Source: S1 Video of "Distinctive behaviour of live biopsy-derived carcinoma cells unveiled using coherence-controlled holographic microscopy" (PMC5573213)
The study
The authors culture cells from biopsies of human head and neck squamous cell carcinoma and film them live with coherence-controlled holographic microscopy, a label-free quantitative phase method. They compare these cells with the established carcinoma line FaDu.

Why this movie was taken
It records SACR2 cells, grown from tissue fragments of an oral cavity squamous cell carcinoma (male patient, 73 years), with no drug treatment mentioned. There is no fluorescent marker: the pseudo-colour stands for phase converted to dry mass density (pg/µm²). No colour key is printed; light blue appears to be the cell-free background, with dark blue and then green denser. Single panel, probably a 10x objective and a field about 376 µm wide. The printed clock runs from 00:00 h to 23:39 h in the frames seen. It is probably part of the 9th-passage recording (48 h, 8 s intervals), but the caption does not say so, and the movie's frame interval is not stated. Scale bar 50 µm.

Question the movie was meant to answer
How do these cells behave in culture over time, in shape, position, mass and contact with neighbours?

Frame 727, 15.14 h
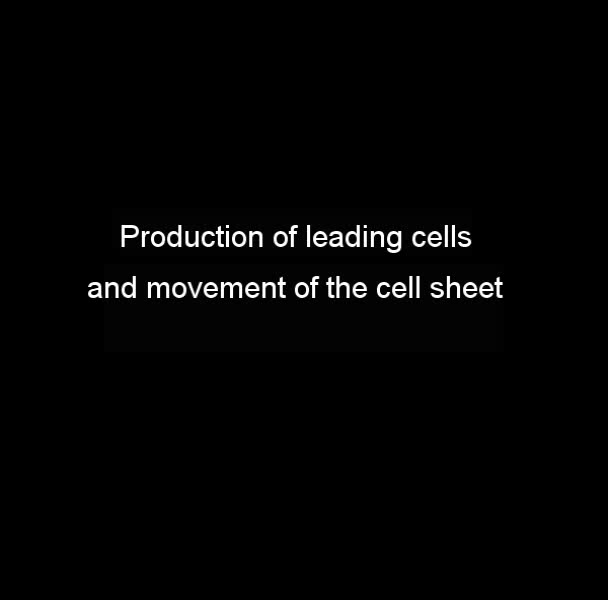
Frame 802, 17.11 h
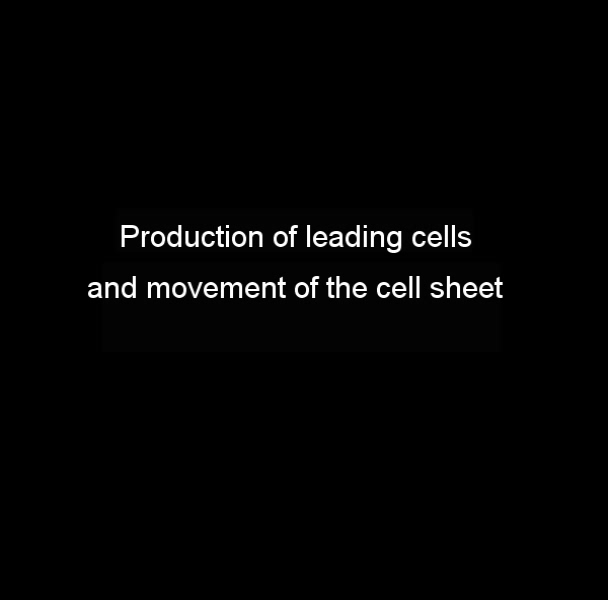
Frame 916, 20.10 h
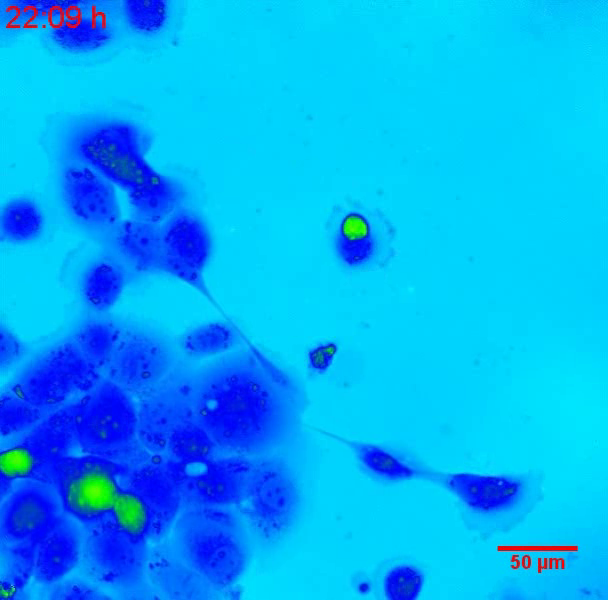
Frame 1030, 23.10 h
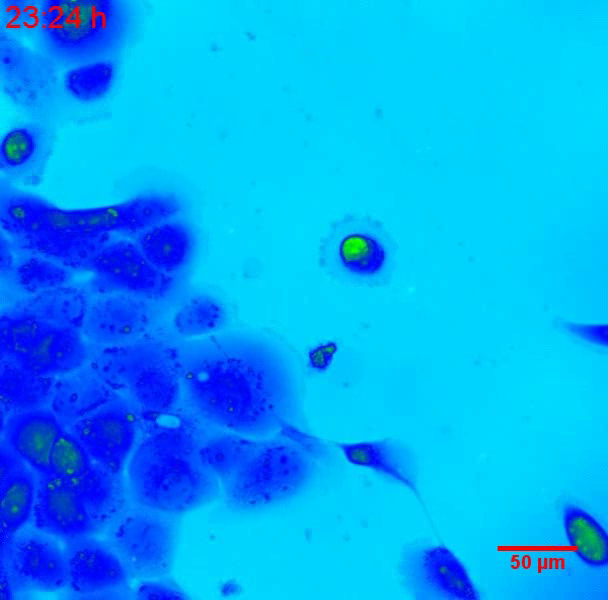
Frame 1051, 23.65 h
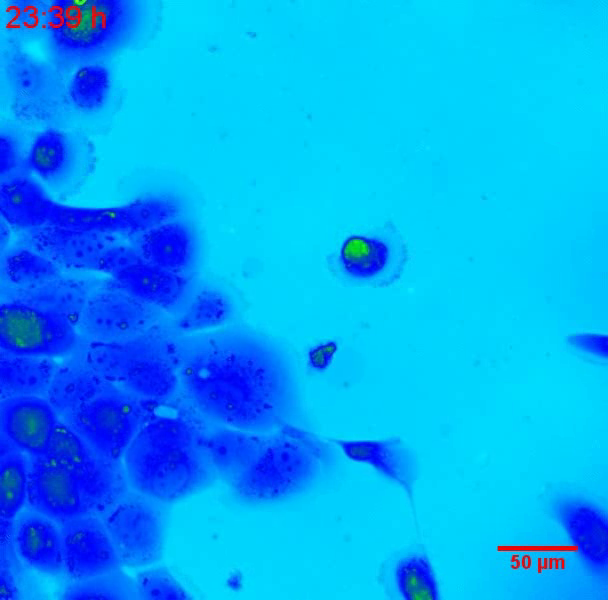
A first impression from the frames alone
A newborn sphere first sits at the edge of its probable sister, then comes to lie inside her outline: possible engulfment of a sister after division. Seen: after a round cell pinches in two, one lobe spreads and the other stays a dense sphere. At 21:39-21:56 the sphere projects from the body. By 22:31-22:47 it lies within the rounded outline, and it remains there at 23:39, still unspread. Established: phase sums through height, so stacking alone gives this picture, and division is a known trigger of entosis in some weakly attached epithelial cells. Inference: stacking remains likeliest, but the gradual inclusion also fits internalisation or regression of an incomplete division. The notes treat this as riding only.

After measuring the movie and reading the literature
Newborn cell stays round beside its sister
In one filmed cancer-cell division, one daughter stayed a dense ball against its spread sister for about 2.7 hours; the mass map does not fit an unchanged ball swallowed by or lying on the sister at the end, but it cannot rule out a flattened ball, partial wrapping or partial re-merging.

The deciding tests, z-sections and membrane, midbody or DNA markers, cannot be run on this film. What follows concerns one pair.

Seen: a rounded cell in open space pinches in two at frames 803-811. One lobe spreads; the other is still a dense ball at the last frame, about 2.7 hours later. The mother weighs about 527 pg. A neighbour dividing at the same moment weighs 568 pg and gives two daughters that flatten in about 20 minutes, as do those of an earlier division. So two of two followed S1 divisions differ from this one, although a chain of round cells in window 2 also stayed unspread for over an hour.

The claimed gradual inclusion is not what the positions show. The ball overlaps its sister early, slides out, moves back and partly out again. Phase adds through height, so stacking can be tested. Sliding the measured ball over the measured sister predicts a peak of about 2.0 pg/um2 and about 300 pg in a disc round the ball at the late separations. None of 61 late frames reaches 1.55 or 280 pg. The early overlap passes: 10 of 10 frames exceed 1.7 and 8 of 10 exceed 280 pg. An unchanged ball on top of, or inside, the sister is therefore a poor fit late on.

Several measurements go against simple side contact. A ball widened by 30% and then stacked gives nearly the observed peak and mass; the outline area shrinks about as stacking predicts; and the model overshoots the early control by about 0.2. The outer edge of the ball does not soften, which argues against flattening, but that was not simulated. Most important, the step between ball and sister falls from 0.211 to about 0.09 pg/um2 per um at about frame 931 and does not recover. Contact with tilt could do this; so could shallow cupping or a failing division. Against full merging, the dense pole keeps about 250 pg for the remaining 1.3 hours.

The best account, at about even odds, is ordinary delayed spreading beside an attached sister. The attachment is inferred from the paper's remark on thin cables. Engulfment is not supported, yet a partial, deformed form is not excluded.

The paper does not show this pair in the text read or in Figs 1 and 4-7, and says no overlapping was seen; the early overlap is one small exception. Entosis between daughters is already published with sections. The one FaDu division followed shows nothing similar.

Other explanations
Partial re-merging (regression of an incomplete division): about 20%. For: inner step lost and not recovered, shared lamella and outline. Against: dense pole keeps about 250 pg for 1.3 h after the step fades, where merging should level it. Needs a DNA or midbody marker.
Stacking of a flattened ball: about 12%. For: widened-ball simulation and outline area. Against: outer edge stays steep; flattening should soften it (inference, not simulated). A rigid ball: under 2%.
Cupping or internalisation by the sister (entosis): about 10%. For: unspread sphere, smooth outline, known after mitosis. Against: no peak or disc-mass gain, eccentric and reversible position, no rim or vacuole resolved. Needs z-sections.
Dying daughter or debris: about 6%. For: small, dense, unspread. Against: no fragmentation, pair mass rises slightly.
Display or splice artefact: under 2%; background steady at 0.12.

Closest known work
Nearest: PMC5505699 (opened, passages), mitosis-driven entosis, including one daughter invading the other. Same: division, then a round daughter against an adherent cell. Different: z-sections and EM prove internalisation there; nothing proves it here. Left as new: only one label-free dry-mass record of a late-spreading sister whose boundary blurs. PMC5624876 (opened; search words not found, not used). PMC9280122 (opened, passages): review of cell-in-cell events in oral carcinoma. PMC10572403 (abstract only): oral carcinoma spheroids. PMC5573213 (source, opened): delayed separation of daughters.

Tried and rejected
Rim-thickness score: failed on its control (a ring-shaped cell with a sphere beside a clear space, 0.5-0.67 in most frames; pair 0.31-0.63), dropped. Polar exposed-edge score: no control, dropped. Its values (0.08, 0.49, 0.11, then 0.24-0.31) also go out and in. One-cell reading from low mass: rejected after the neighbour's 568 pg mother was measured. Thresholded sphere mass of about 180 pg is not a daughter mass; the 8.5 um disc (about 250 pg) includes lamella and blur, so equal division is not shown. Corrected from my first report: by the printed clock (about 40 s per frame) control daughters flatten in about 20 min, not 40, and the boundary is blurred for 1.3 h, not 1.9.

